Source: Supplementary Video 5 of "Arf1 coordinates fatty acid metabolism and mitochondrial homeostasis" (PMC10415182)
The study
The authors work with the budding yeast Saccharomyces cerevisiae and with human cells, and ask how the small GTPase Arf1 relates to mitochondria and to lipid metabolism. They compare yeast strains with normal, mutated or deleted ARF1, at 23 °C or after a 30 min shift to 37 °C.

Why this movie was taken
It is the wild-type control at 23 °C, one of a set of four with wild type at 37 °C and the ARF1 deletion strain at both temperatures. Living yeast cells express the mitochondrial protein Tom70 fused to mCherry, shown here in greyscale; cell outlines are not visible. Single panel. The words Fusion (yellow) and Fission (white/grey) are a colour key: yellow arrows mark fusion sites and white arrows fission sites. The methods state sequential imaging over 2 min; the frame interval is not given, and no clock or scale bar is visible in the first and last frames. These two frames look different, so the file may join several cells or clips; this is unsure.

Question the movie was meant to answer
Do mitochondria in wild-type cells at 23 °C fuse or divide during the recording, and if so, where and how often?

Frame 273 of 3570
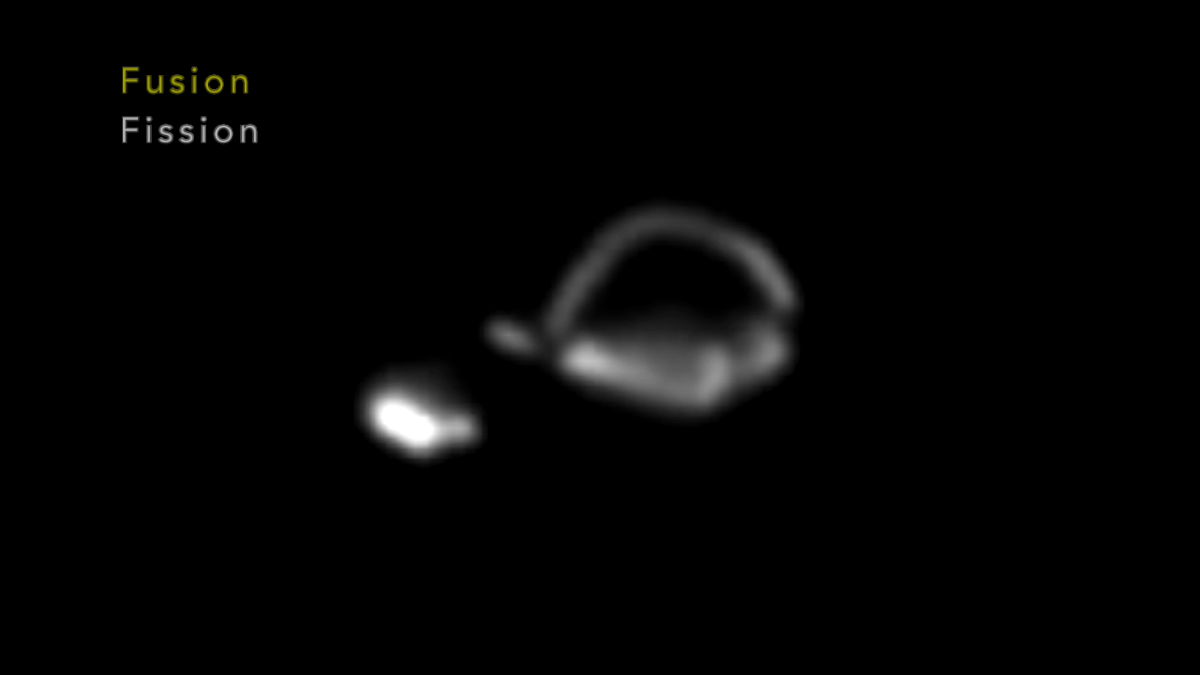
Yeast mitochondria form a small network of tubules beneath the plasma membrane, continually remodelled by two opposing machineries. Known from other work, Fzo1 and Ugo1 join outer membranes and Mgm1 joins inner membranes, while Fis1 and Mdv1 recruit the dynamin Dnm1, which constricts and cuts tubules. Balanced activity keeps the network connected, mixes its contents and leaves pieces that can be passed to the bud. This wild-type control at 23 °C sets the normal rate of both events, against which heat and loss of Arf1 can be judged. Tom70-mCherry marks the outer membrane, so it can show tubules meeting or parting but not whether their matrices have mixed.

At this moment the network is largely tubular rather than fragmented. One long, thin tubule arches around a dark interior, probably following the cell cortex, and faces a thicker band in which several tubules probably overlap. The arch nearly meets this band at both ends, with a faint gap at one; a short mitochondrion lies just outside the other. These are plausible fusion or fission sites, but one frame cannot tell which. The brighter, compact mitochondrial cluster farther away may belong to a bud or a neighbouring cell. No event is marked yet.

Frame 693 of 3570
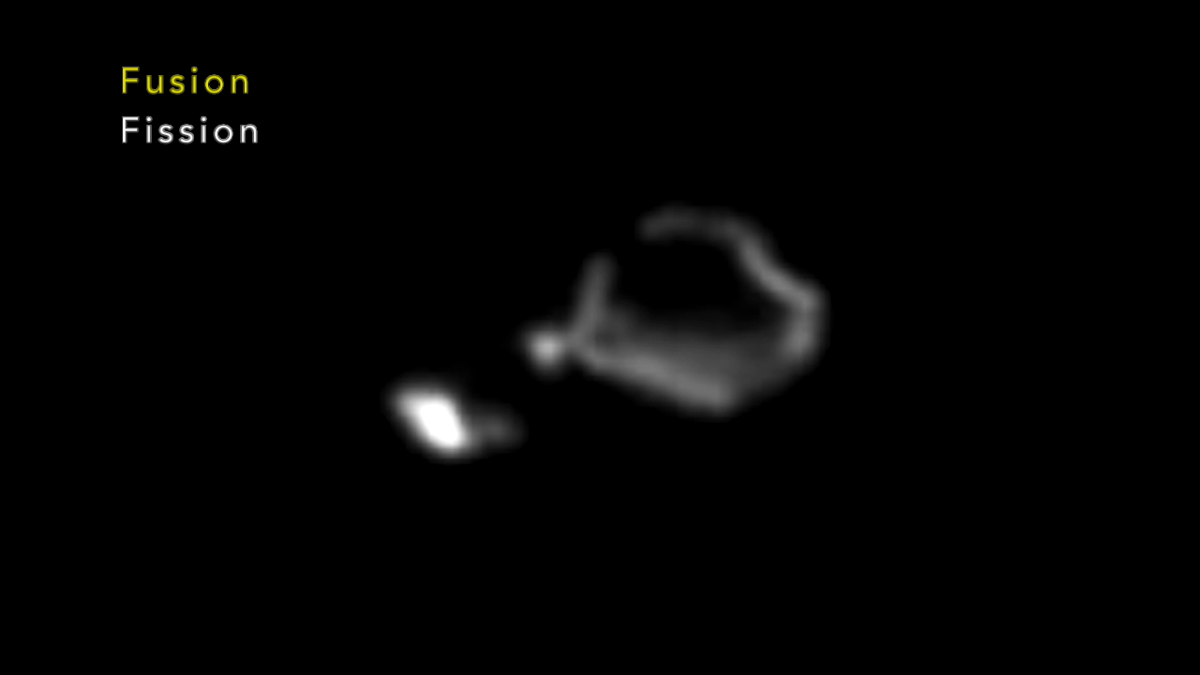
The network divides and joins almost at once. The arching tubule first bends inward, straightens while still continuous, then thins and parts along its flank at the site marked as fission. The gap persists and widens as the two free ends draw apart, which favours a true cut over brief defocus. Probably Dnm1 assembled there and constricted the tubule until its membranes severed, with released tension or cytoskeletal pulling separating the ends; Dnm1 itself is not labelled.

The notch between the arch's opposite end and the band is still visible as the flank thins, and fills in just as the cut opens. The long part of the arch then looks continuous with the band, so if that junction is real the cut opens a loop without releasing a separate mitochondrion. Slack from the cut may have let this end settle onto the band, but a small shift into focus could also smooth it. The cut leaves a short stub at the other end.

In the same brief period the short outer mitochondrion closes its gap with the band's corner. It then stretches faintly almost to the bright cluster and draws back to a round spot still touching the corner. No fusion is marked there, so close contact or overlap remains possible.

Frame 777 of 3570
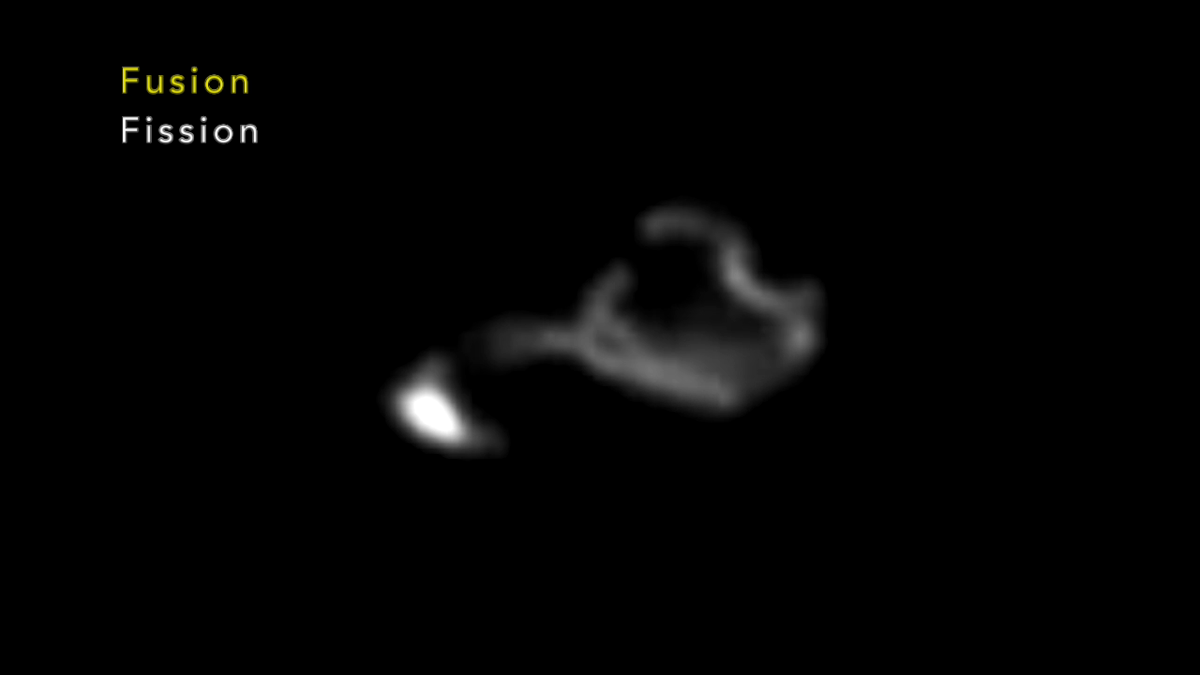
The short outer mitochondrion continues to behave as part of the network. From a round spot against the corner of the band it stretches outward again as a thin tubule that stays continuous with the band. Its repeated stretching without coming loose makes fusion plausible, but no fusion is marked, and tight contact or overlap would look the same with an outer-membrane marker.

The tubule reaches toward the bright cluster, which puts out a short projection roughly facing it, though a gap with barely any Tom70 signal remains. In budding yeast, the motor Myo2 pulls mitochondria along actin cables, so cytoskeletal pulling probably draws the tubule out. If the cluster lies in a bud, this could be inheritance transport, but without cell outlines that is a guess.

The earlier cut persists: the stub leans toward the opposite free end without rejoining it. The remaining arch buckles inward and kinks sharply near its attached end, consistent with a flexible tubule that has lost one anchor.

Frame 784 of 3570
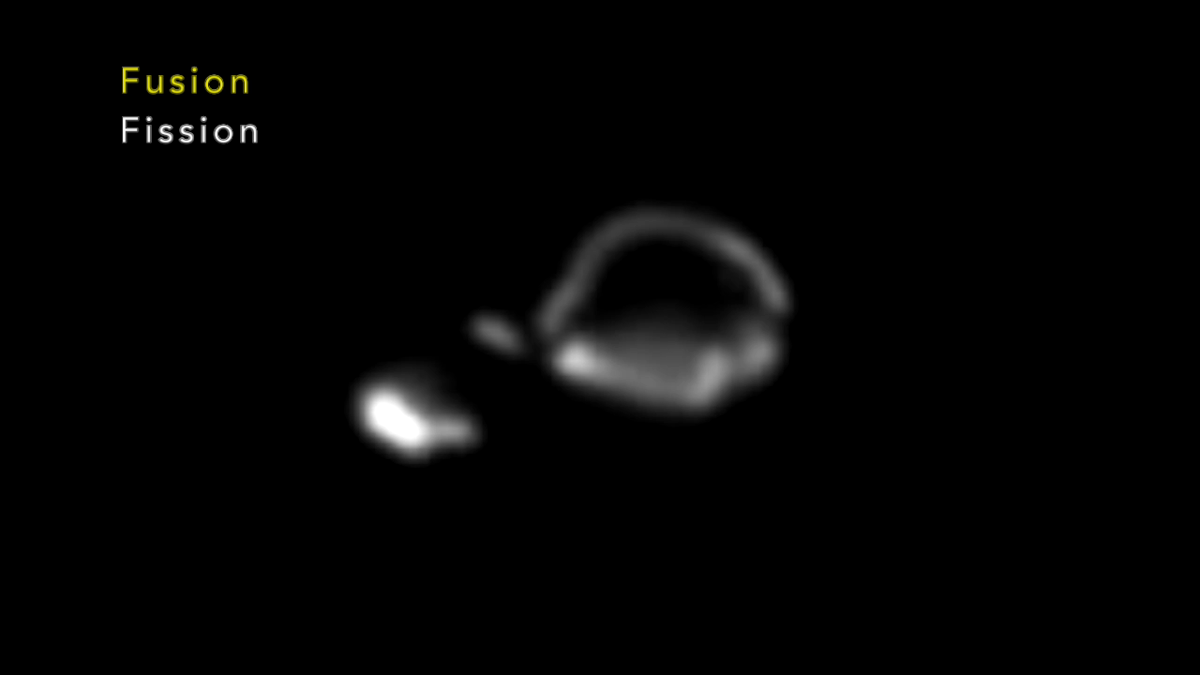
The mitochondria did not rejoin here: the recording almost certainly restarts, showing the same network in its earlier, uncut state. In a single frame step the severed arch becomes whole, the kink disappears, the stub is gone, and the stretched tubule is replaced by the short mitochondrion lying outside the band. Real fusion would require the free ends to approach and dock before their membranes merged, and no such approach is seen. This layout matches the one in my first note, so any fission that follows is probably the same event replayed and should not be counted twice.

The comparison of start and end is still useful. The short mitochondrion begins with a dark gap between it and the network, whereas at the end a continuous tubule extends from the band in its place. That keeps fusion plausible, though overlap is not excluded. The marked cut therefore remains the only well-supported fission so far.

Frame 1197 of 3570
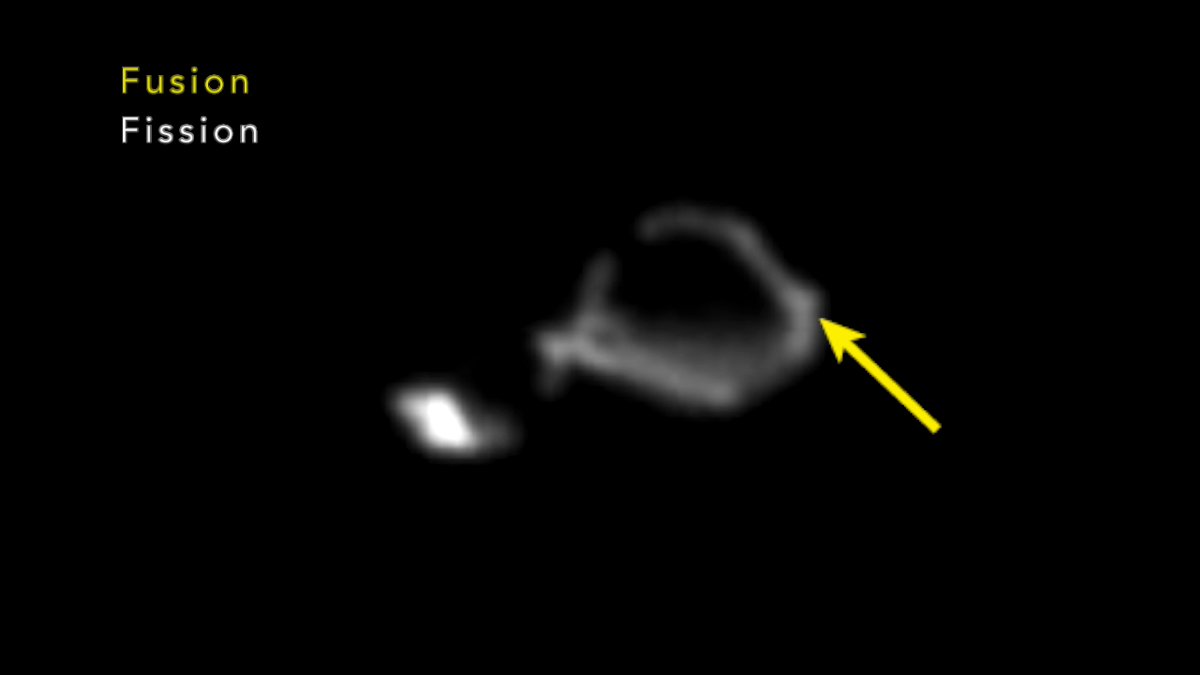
The network's fusion is now marked, and it happens together with the cut rather than clearly before it. The free end of the arch joins the thick band at the marked site: a narrow notch separates them while the arch is whole, is still there as the flank thins, and fills in just as the flank parts. The tubule then stays continuous there even as the arch bends. Probably Fzo1 tethered and merged the outer membranes; with Tom70 alone, inner-membrane fusion remains unseen.

The flank fission is the same event replayed, not a second cut. Its timing matters: the arch loses one anchor and gains the other almost at once, so its longer part stays attached at the new junction. The cut may have slackened the arch and let its end dock, which is a guess, or a shift in focus may have smoothed the notch at that moment. Either way, fusion and fission rewire the network without fragmenting it.

The short mitochondrion again closes on the opposite corner in the same brief period, extends faintly toward the bright cluster, then gives way to a shorter, forked end. Retraction or movement out of focus could explain this; it remains unmarked as fusion.

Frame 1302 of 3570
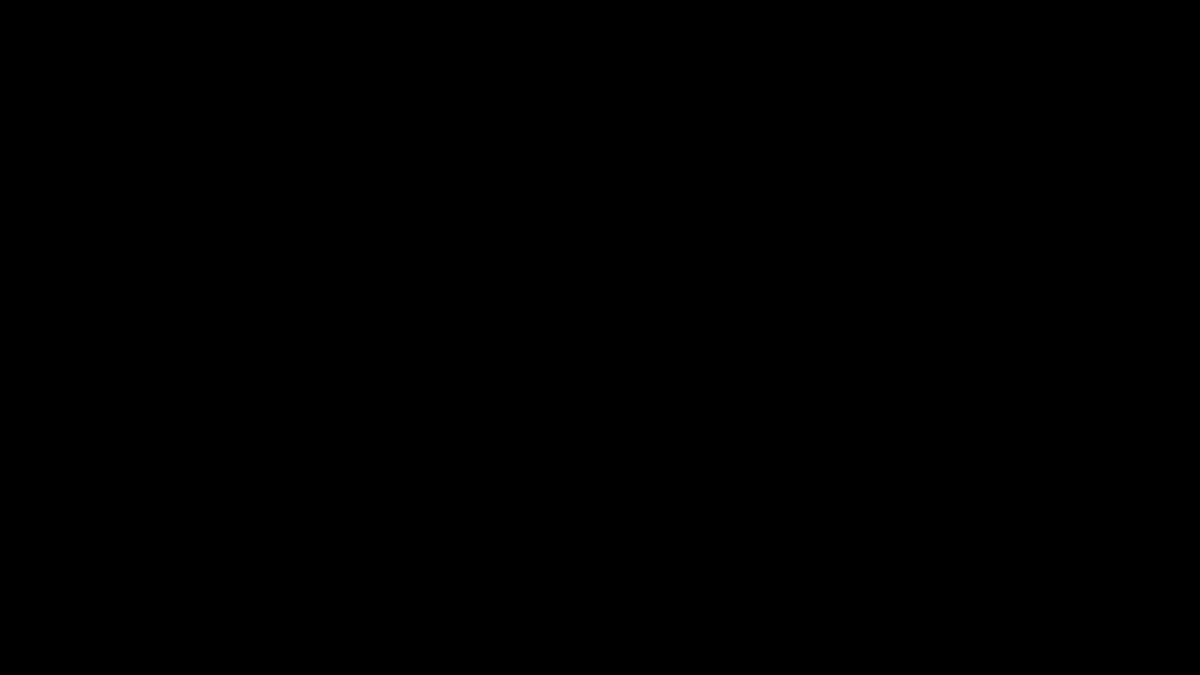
The new fusion junction holds under bending, which strengthens the case for a real connection. The freed arch buckles progressively inward into a sharp kink, yet its base stays joined to the band at the marked site. A tubule merely lying across the band could have slid or separated, though tight tethering is not excluded. Across the cut, the stub and free end remain apart, so the fission is not reversed before the clip ends.

At the opposite corner, the short mitochondrion puts out a brief, thin prong toward the cluster, gathers into a compact spot with a narrowed link to the band, then stretches into a thin, faint tubule. The link narrows but its Tom70 signal stays well above that of the original gap, so the connection, or a very tight contact, is kept. The bright cluster later extends a projection near the tubule's tip, but a gap remains; cytoskeletal pulling is probable.

This replays the ending seen before. The final blackness follows a fade-out, so it is editing rather than Tom70 loss. Across this clip, the network shows one marked fusion and one marked fission.

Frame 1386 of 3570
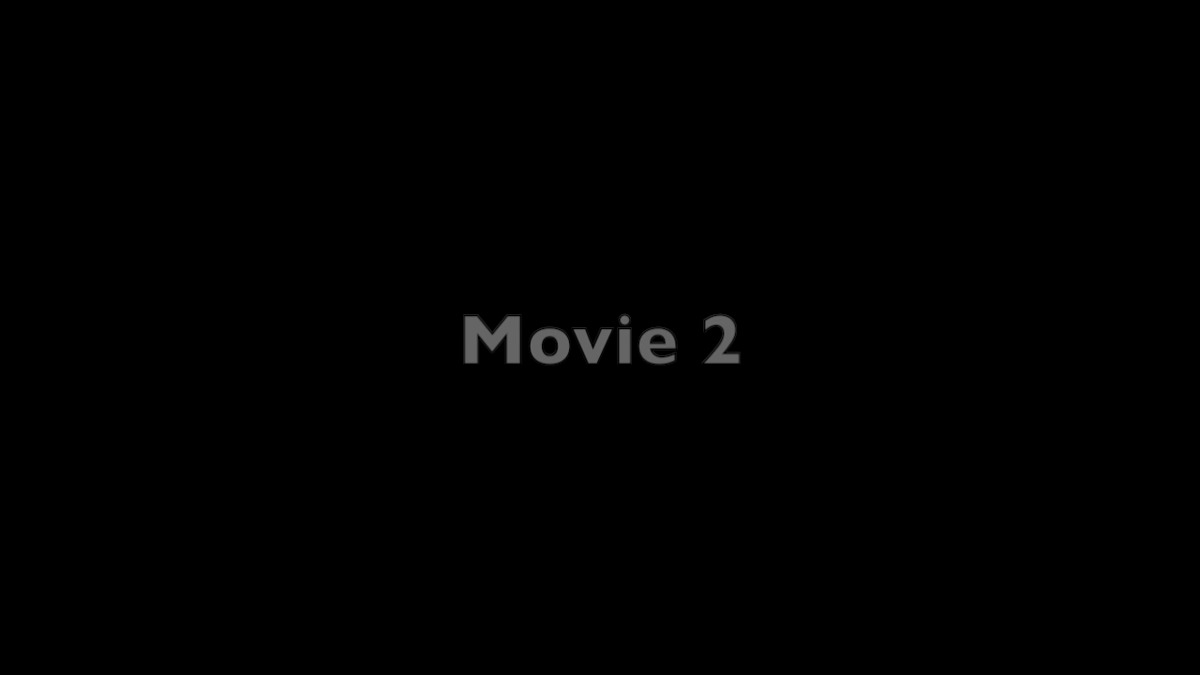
No mitochondria are shown in this interval, so it says nothing new about fusion or fission. A "Movie 2" title card fades in and out, confirming that the file joins separate clips and that the first has ended.

The mitochondria that follow are probably from another wild-type cell or field at 23 °C, though the card does not say which. If so, their events should be counted separately, and any difference in network shape between the clips would reflect variation between cells rather than change over time. The first network's tally stays at one marked fusion and one marked fission, with replays excluded. One event of each kind is compatible with balanced remodelling but too few to set a rate; a second network can test whether both activities recur in wild-type cells. Clips chosen as examples may still overstate how often such events occur.

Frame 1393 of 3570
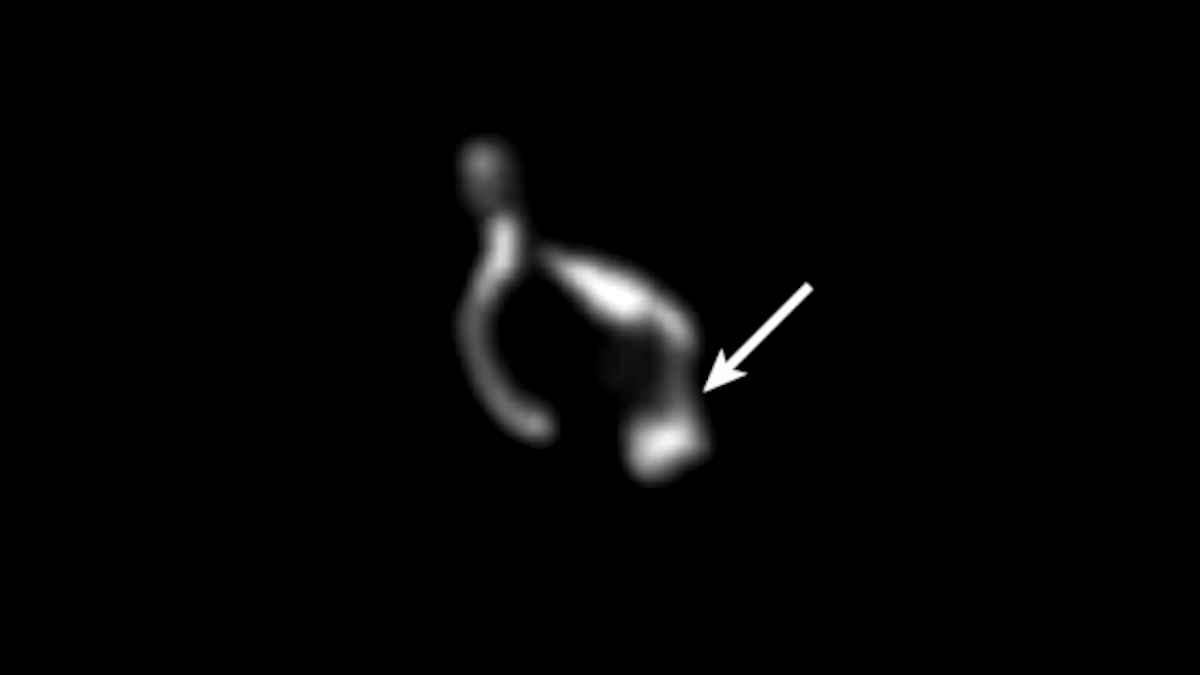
A second mitochondrial network, probably in another wild-type cell, starts in a partly divided layout, with a site marked for fission that is not yet cut. A bright, tapering tubule bends around and stays joined by a faint bridge to a compact mitochondrion, and the marker points at that bridge. The weak Tom70 signal there suggests a thin or constricted segment, although a stretch dipping out of focus would look the same. In yeast, ER contacts often mark such narrowed sites before Dnm1 assembles and severs them; neither is labelled here.

A separate, curved tubule lies opposite, probably following the cortex. A narrow dark gap divides it from the tapered tip, and its far end stops short of the compact mitochondrion. With no other visible link, a cut at the bridge could release that mitochondrion as a separate piece, unlike the first network's cut. No event has occurred yet, so the tally is unchanged.

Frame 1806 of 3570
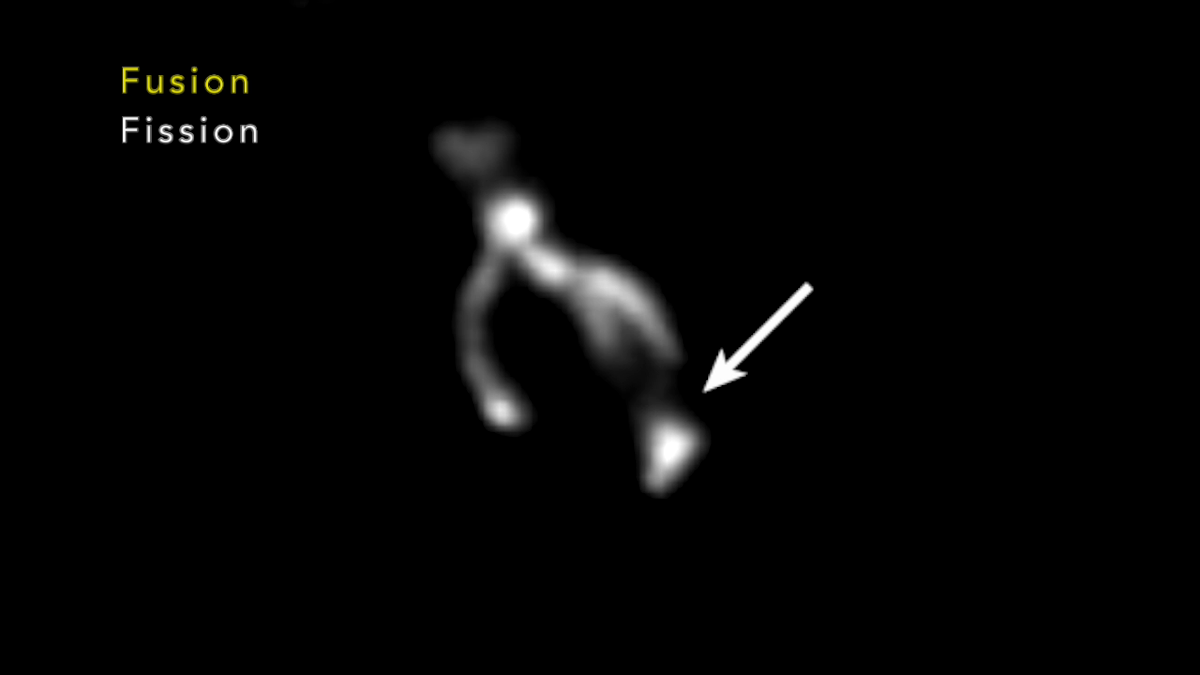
The second network undergoes fission at the marked bridge, and the compact mitochondrion separates from the tubule, as its layout suggested it might. The bridge first stays continuous and even gains Tom70 signal, so its early faintness was probably not a stable pre-cut constriction. It then narrows abruptly to a tapered end beside the compact mitochondrion, and a wider gap opens. That sequence fits Dnm1-driven constriction and severing, followed by recoil or cytoskeletal pulling. Only a trace of signal remains in the gap, so a very thin or out-of-focus link is not fully excluded.

Long before this cut, the tubule's opposite tip closes its gap with the curved tubule and stays joined as both shift. This is probably fusion, though it is unmarked and tight contact would look similar. If real, the network gains a partner at one end before losing a piece at the other. Beyond that junction, a dim mitochondrion that began weakly linked to the curved tubule draws clear of it, then returns close by; whether it was ever joined is unclear.

A faint side branch now hangs from the tubule near the cut, perhaps a new branch or one moving into focus.

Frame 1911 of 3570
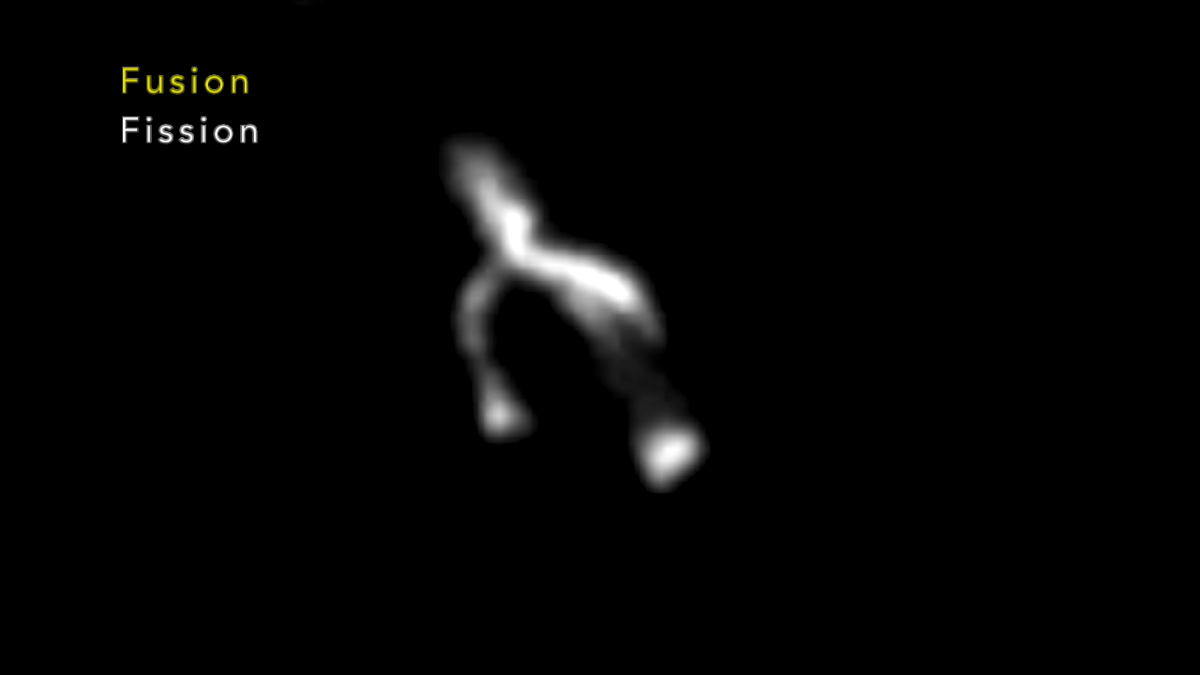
The network does not rejoin across the cut, but the faint side branch now makes complete separation less certain. The tubule's tapered tip draws back slightly and stays apart from the compact mitochondrion, as expected after severing. Dim Tom70 signal nevertheless persists between the side branch and that mitochondrion, forming a hazy streak by the end. The branch may therefore be a thin or out-of-focus link that bypasses the cut, rather than the new branch I suggested; blur from neighbouring mitochondria could also contribute.

At the opposite end, the junction with the curved tubule holds, supporting the unmarked fusion. Its round, bright spot lengthens and, late and abruptly, becomes continuous with a previously dim mitochondrion beyond it. A tubule tilting into focus explains this at least as well as another fusion, because the dim piece already lay almost against the spot.

The curved tubule also narrows just before its swollen free end, possibly an early constriction, but nothing separates.

